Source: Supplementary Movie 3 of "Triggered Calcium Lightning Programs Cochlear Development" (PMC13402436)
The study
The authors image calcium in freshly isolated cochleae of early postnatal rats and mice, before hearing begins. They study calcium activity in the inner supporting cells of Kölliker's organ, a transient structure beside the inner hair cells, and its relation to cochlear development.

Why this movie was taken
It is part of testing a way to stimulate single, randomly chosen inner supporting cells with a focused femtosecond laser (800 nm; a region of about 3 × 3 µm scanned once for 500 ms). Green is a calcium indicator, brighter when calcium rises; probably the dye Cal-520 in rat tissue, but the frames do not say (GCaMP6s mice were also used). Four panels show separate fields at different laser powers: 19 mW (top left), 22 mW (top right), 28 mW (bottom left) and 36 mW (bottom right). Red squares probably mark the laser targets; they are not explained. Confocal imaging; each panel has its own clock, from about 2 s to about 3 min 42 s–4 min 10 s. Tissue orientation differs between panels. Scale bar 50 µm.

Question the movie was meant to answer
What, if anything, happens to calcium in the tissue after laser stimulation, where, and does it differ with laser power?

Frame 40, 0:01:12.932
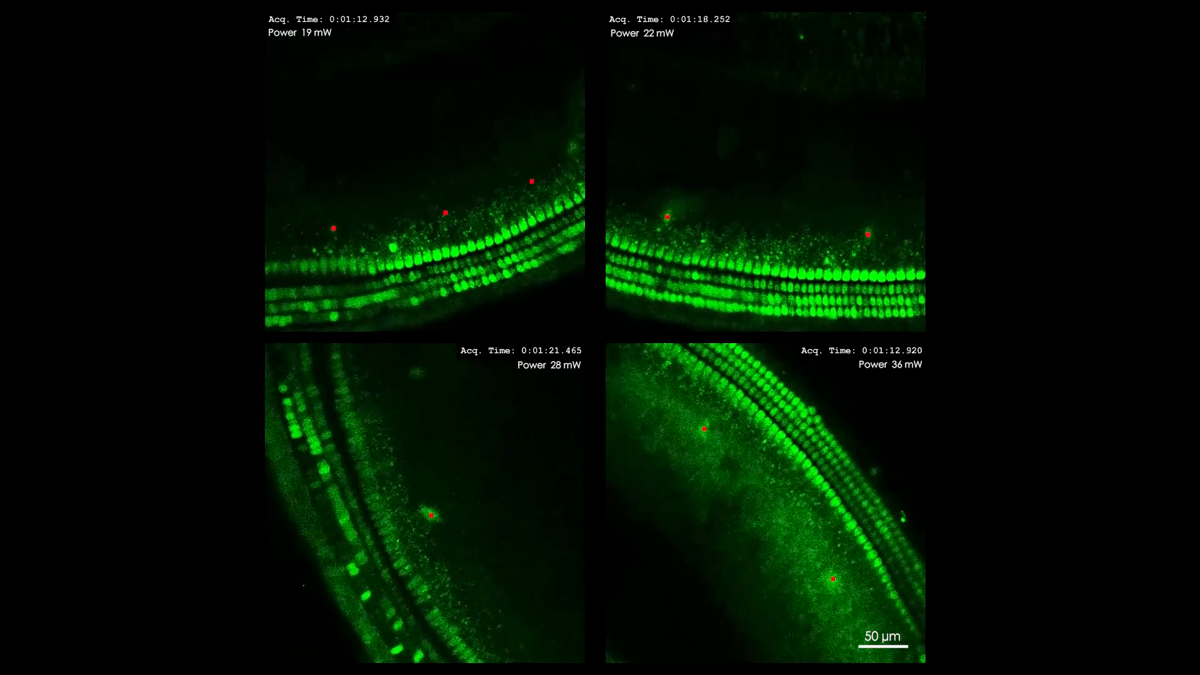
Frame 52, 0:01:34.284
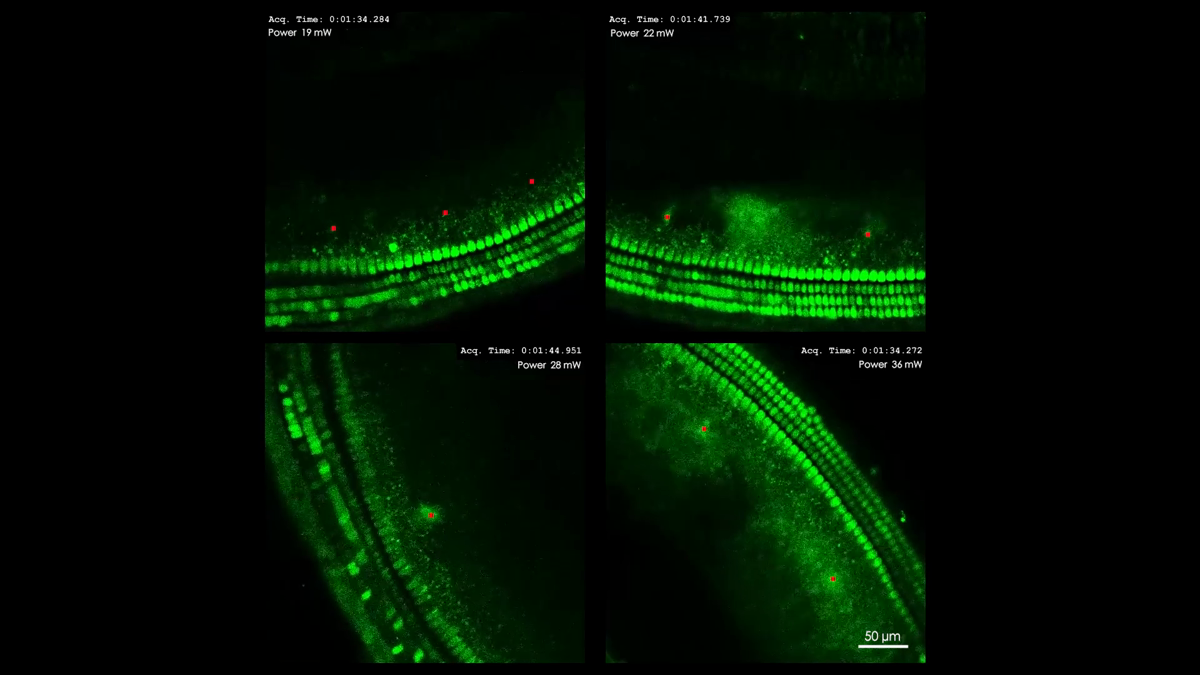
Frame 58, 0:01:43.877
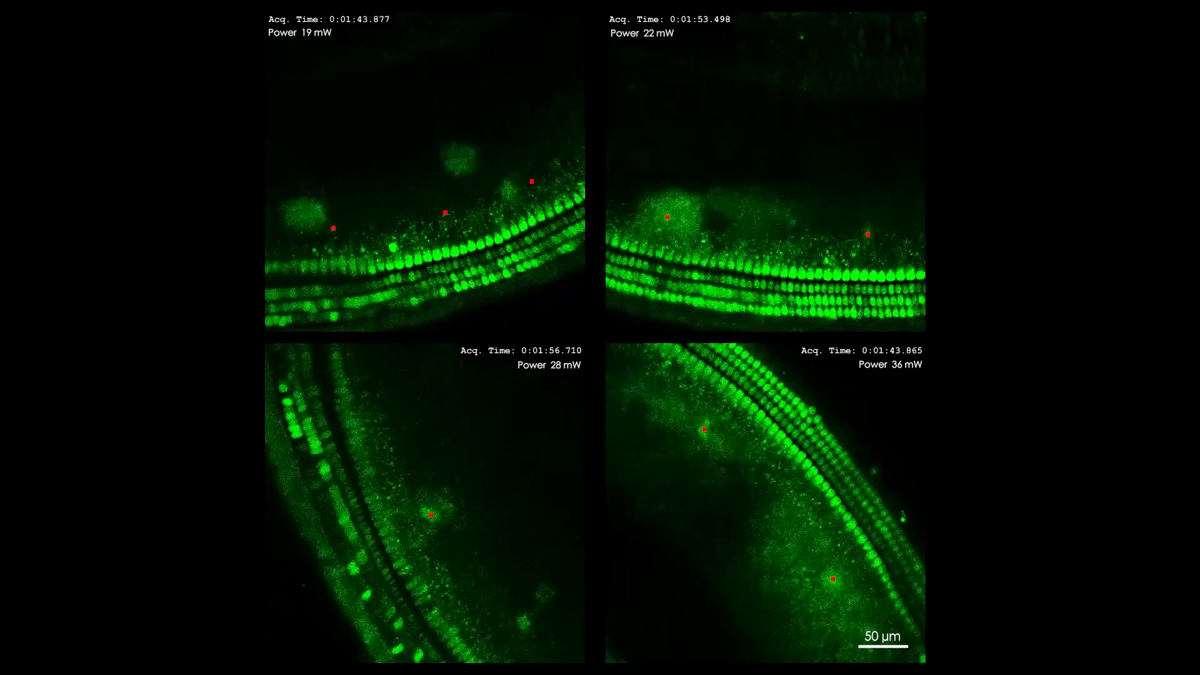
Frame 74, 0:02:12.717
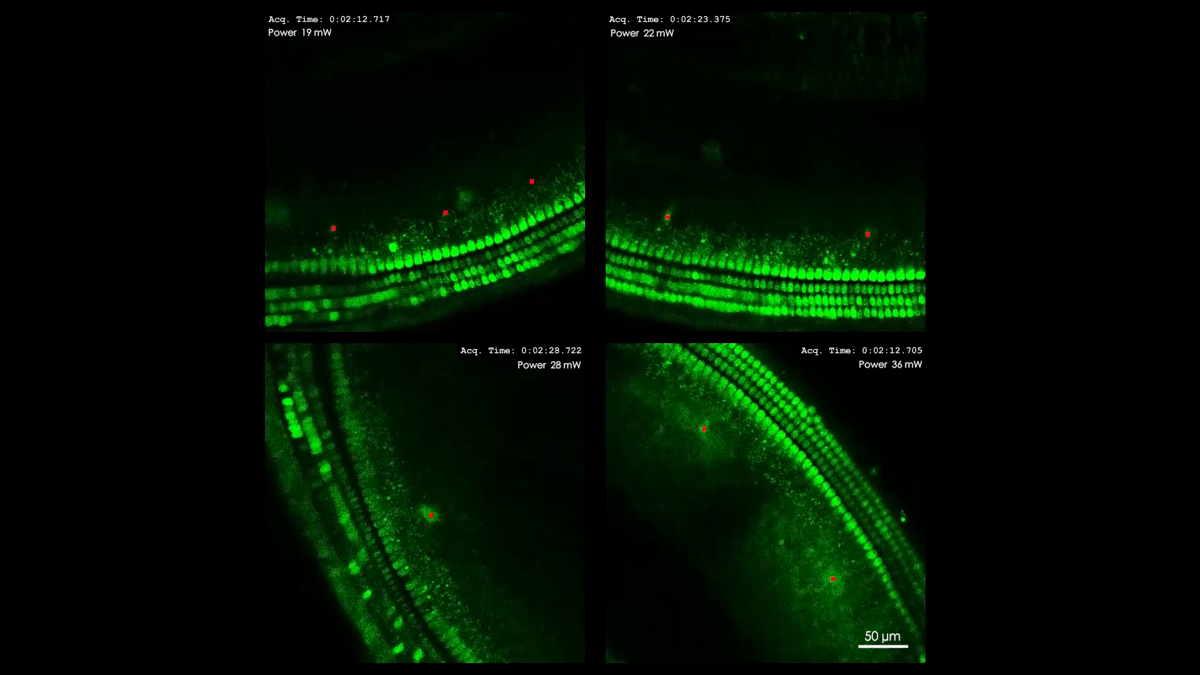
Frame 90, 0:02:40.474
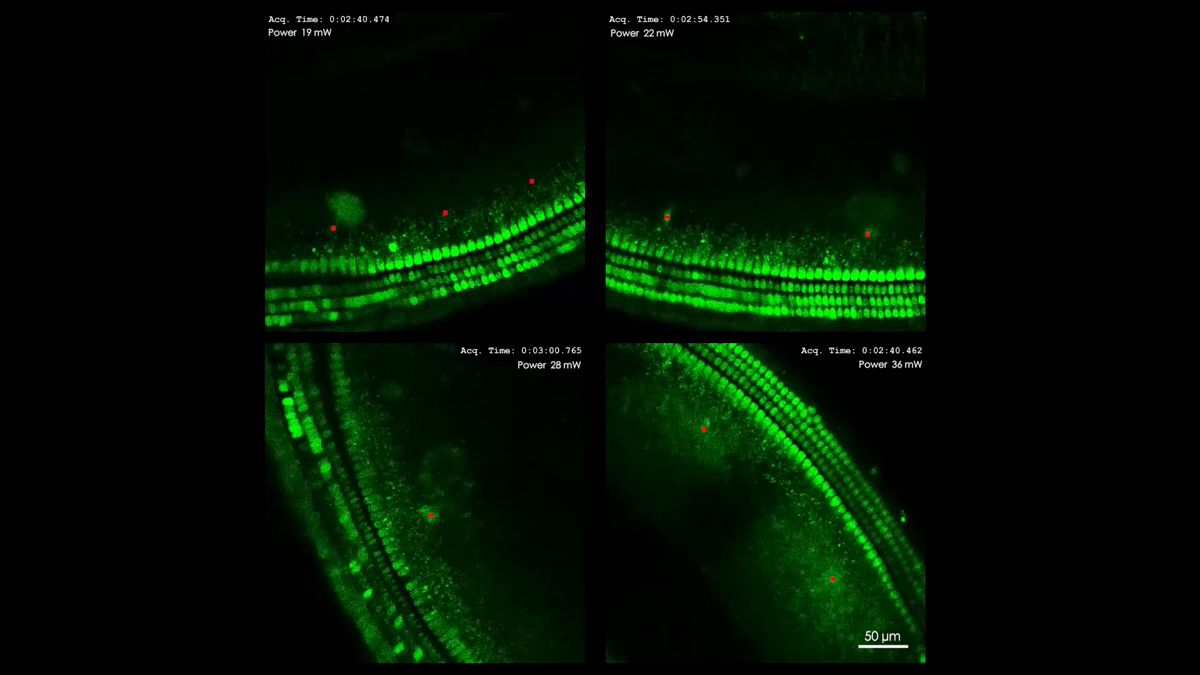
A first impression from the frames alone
Transient waves become a sustained, accelerating and damped calcium rhythm. Seen: after the two waves meet, supporting cells do not return to rest. They brighten and dim repeatedly for over 2.5 minutes. The interval falls from about 20 s to about 10-13 s while the swings shrink and the active groups become smaller and grainier. Nothing comparable follows the 28 mW wave. Inference: strong stimulation may push the tissue from one-shot excitation into an oscillating state, perhaps through lasting ATP that drives store release and refilling. A shortening period as amplitude falls is not what simple exhaustion of an ATP source predicts, so receptor desensitisation, lower store content or loss of cell-to-cell synchrony may be involved. Two targets in one field, or tissue damage, could also explain it.

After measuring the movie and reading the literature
Strong laser leaves cochlear cells pulsing with calcium
In the one field hit with the strongest laser, supporting cells of the immature cochlea kept pulsing with calcium for up to about three minutes; the beats came faster (about 19 s to about 13 s apart), got weaker and fell out of step, and outlying cells stopped first.

What cannot be settled comes first. There is a single 36 mW field, with two targets, no damage marker and no drug applied. Power, target number, tissue state and injury cannot be separated, and the mechanism is untested. The source's own plot of this experiment, Supplementary Fig. 9, could not be opened.

The rhythm itself is real. After the two waves fill Kölliker's organ, supporting cells do not settle: raw traces peak at about 50, 71, 90, 109 and 126 s. Under the same test, 63% of responding tiles in this field are periodic, none at 19, 22 or 28 mW, and 1% of windows in an unstimulated movie. Hair cells in the same field stay steady and nothing drifts.

It speeds up. The median interval falls from 19.2 to 12.8 s. Of 253 responding tiles, 89 keep an unbroken train long enough to test, and 77 of these shorten, from about 18 to 13 s; 12 do not. It holds without filtering (68 of 79), around both targets (25 of 26 and 52 of 63) and in 17 of 18 separate blocks of about 50 µm. Artificial signals of constant period keep it through the same analysis, though irregular beats alone can shorten a minority of trains.

Much of the apparent damping is cells falling out of step: the field average loses ten-fold of its swing, a single tile less than three-fold. Cells beyond 75 µm from a target stop about 100 s sooner than those at 15-60 µm. Beside the targets, calcium is highest and swings little.

A drive that is strongest at the targets and fades would fit this layout. That idea is published for this tissue: oscillations appear during recovery from excess ATP (PMC8928193), and a review lists oscillations after intercellular waves nearby. The source's legend also names laser-excited 'wave oscillations' and their average frequency. So the kind of event is known and partly reported.

What remains possibly new is the acceleration, loss of agreement and retreat, seen together in one field. Evidence against a simple fading drive is plain: the rhythm quickens as calcium falls, and interval has little relation to local calcium after about 70 s. Evidence against assuming ATP: the source could still excite 28 mW waves with P2 receptors blocked. Evidence against injury alone: damage-evoked repetitive signals were reported absent in immature cochlea. One against two targets at 36 mW, with a damage dye and apyrase added after the first wave, would decide most of this.

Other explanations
1. Injury or calcium overload of the struck cells as the lasting source: about 50%; it can coexist with the main explanation, as the origin of the drive. For: calcium stays raised near both targets to the end, and activity persists near them. No damage dye, so undecidable.
2. Two targets needed, rather than power: about 25%. The 28 mW field had one target. The 22 mW field had two and no rhythm, but no large wave at stimulation. Rhythm on the far side of the upper target argues against a need for wave collision.
3. Different tissue or age: about 20%; one field per power.
4. Spontaneous waves mistaken for rhythm: <3%.
5. Focus, drift, illumination or filter artefact: <2%.
6. Acceleration as chance beat jitter: <3% for the group. Jitter shortens 5-22% of synthetic trains, but leaves the median near 19 s.
7. Loss of synchrony alone: rejected; local amplitude and intervals also fall.

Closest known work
Nearest: PMC8928193 (opened). Kölliker's organ cultures; calcium oscillations in the falling phase after supramaximal ATP, absent with reduced Cx26, explained (citing Ceriani 2016) by IP3R and SERCA within a limited ATP range. Same tissue and sequence; differs in bath ATP instead of a laser spot. Left as new in the passages read: shortening interval, loss of synchrony, retreat towards the source.
PMC3408374 (opened): review; oscillations in cochlear non-sensory cells (lesser epithelial ridge) after wave propagation, submicromolar ATP or ectonucleotidase block. Neighbouring region.
PMC8249419 (opened): femtosecond stimulation of store-operated entry; rise and oscillations in target and neighbouring brain neurons. Other tissue.
PMC10899329 (opened): laser damage in cochlea; delayed repetitive signals 1-2 per minute, stated absent from immature tissue, so it does not support a pure injury account.
PMC6312409 (opened): adult periodic waves, about one per 10 min.
PMC2324058 (abstract only): femtosecond-induced oscillations in GH3 cells.
Ceriani 2016 was not found by search and was not read; its model may address period.

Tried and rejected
Drift or focus. Noise: white-noise surrogates give no intervals. Filter making the shortening: unfiltered traces shorten in 68 of 79, fixed-period synthetics do not shorten as a group. Neighbouring tiles counted as independent: 17 of 18 blocks of about 50 µm agree. Spontaneous activity. Interval set by distance or elevation: weak and inconsistent. Silence in Movie S4 not counted: too short and drug-treated. A first version counted 81 of 89 trains by rank correlation; the simpler first-against-last count is 77 of 89 and is used here.

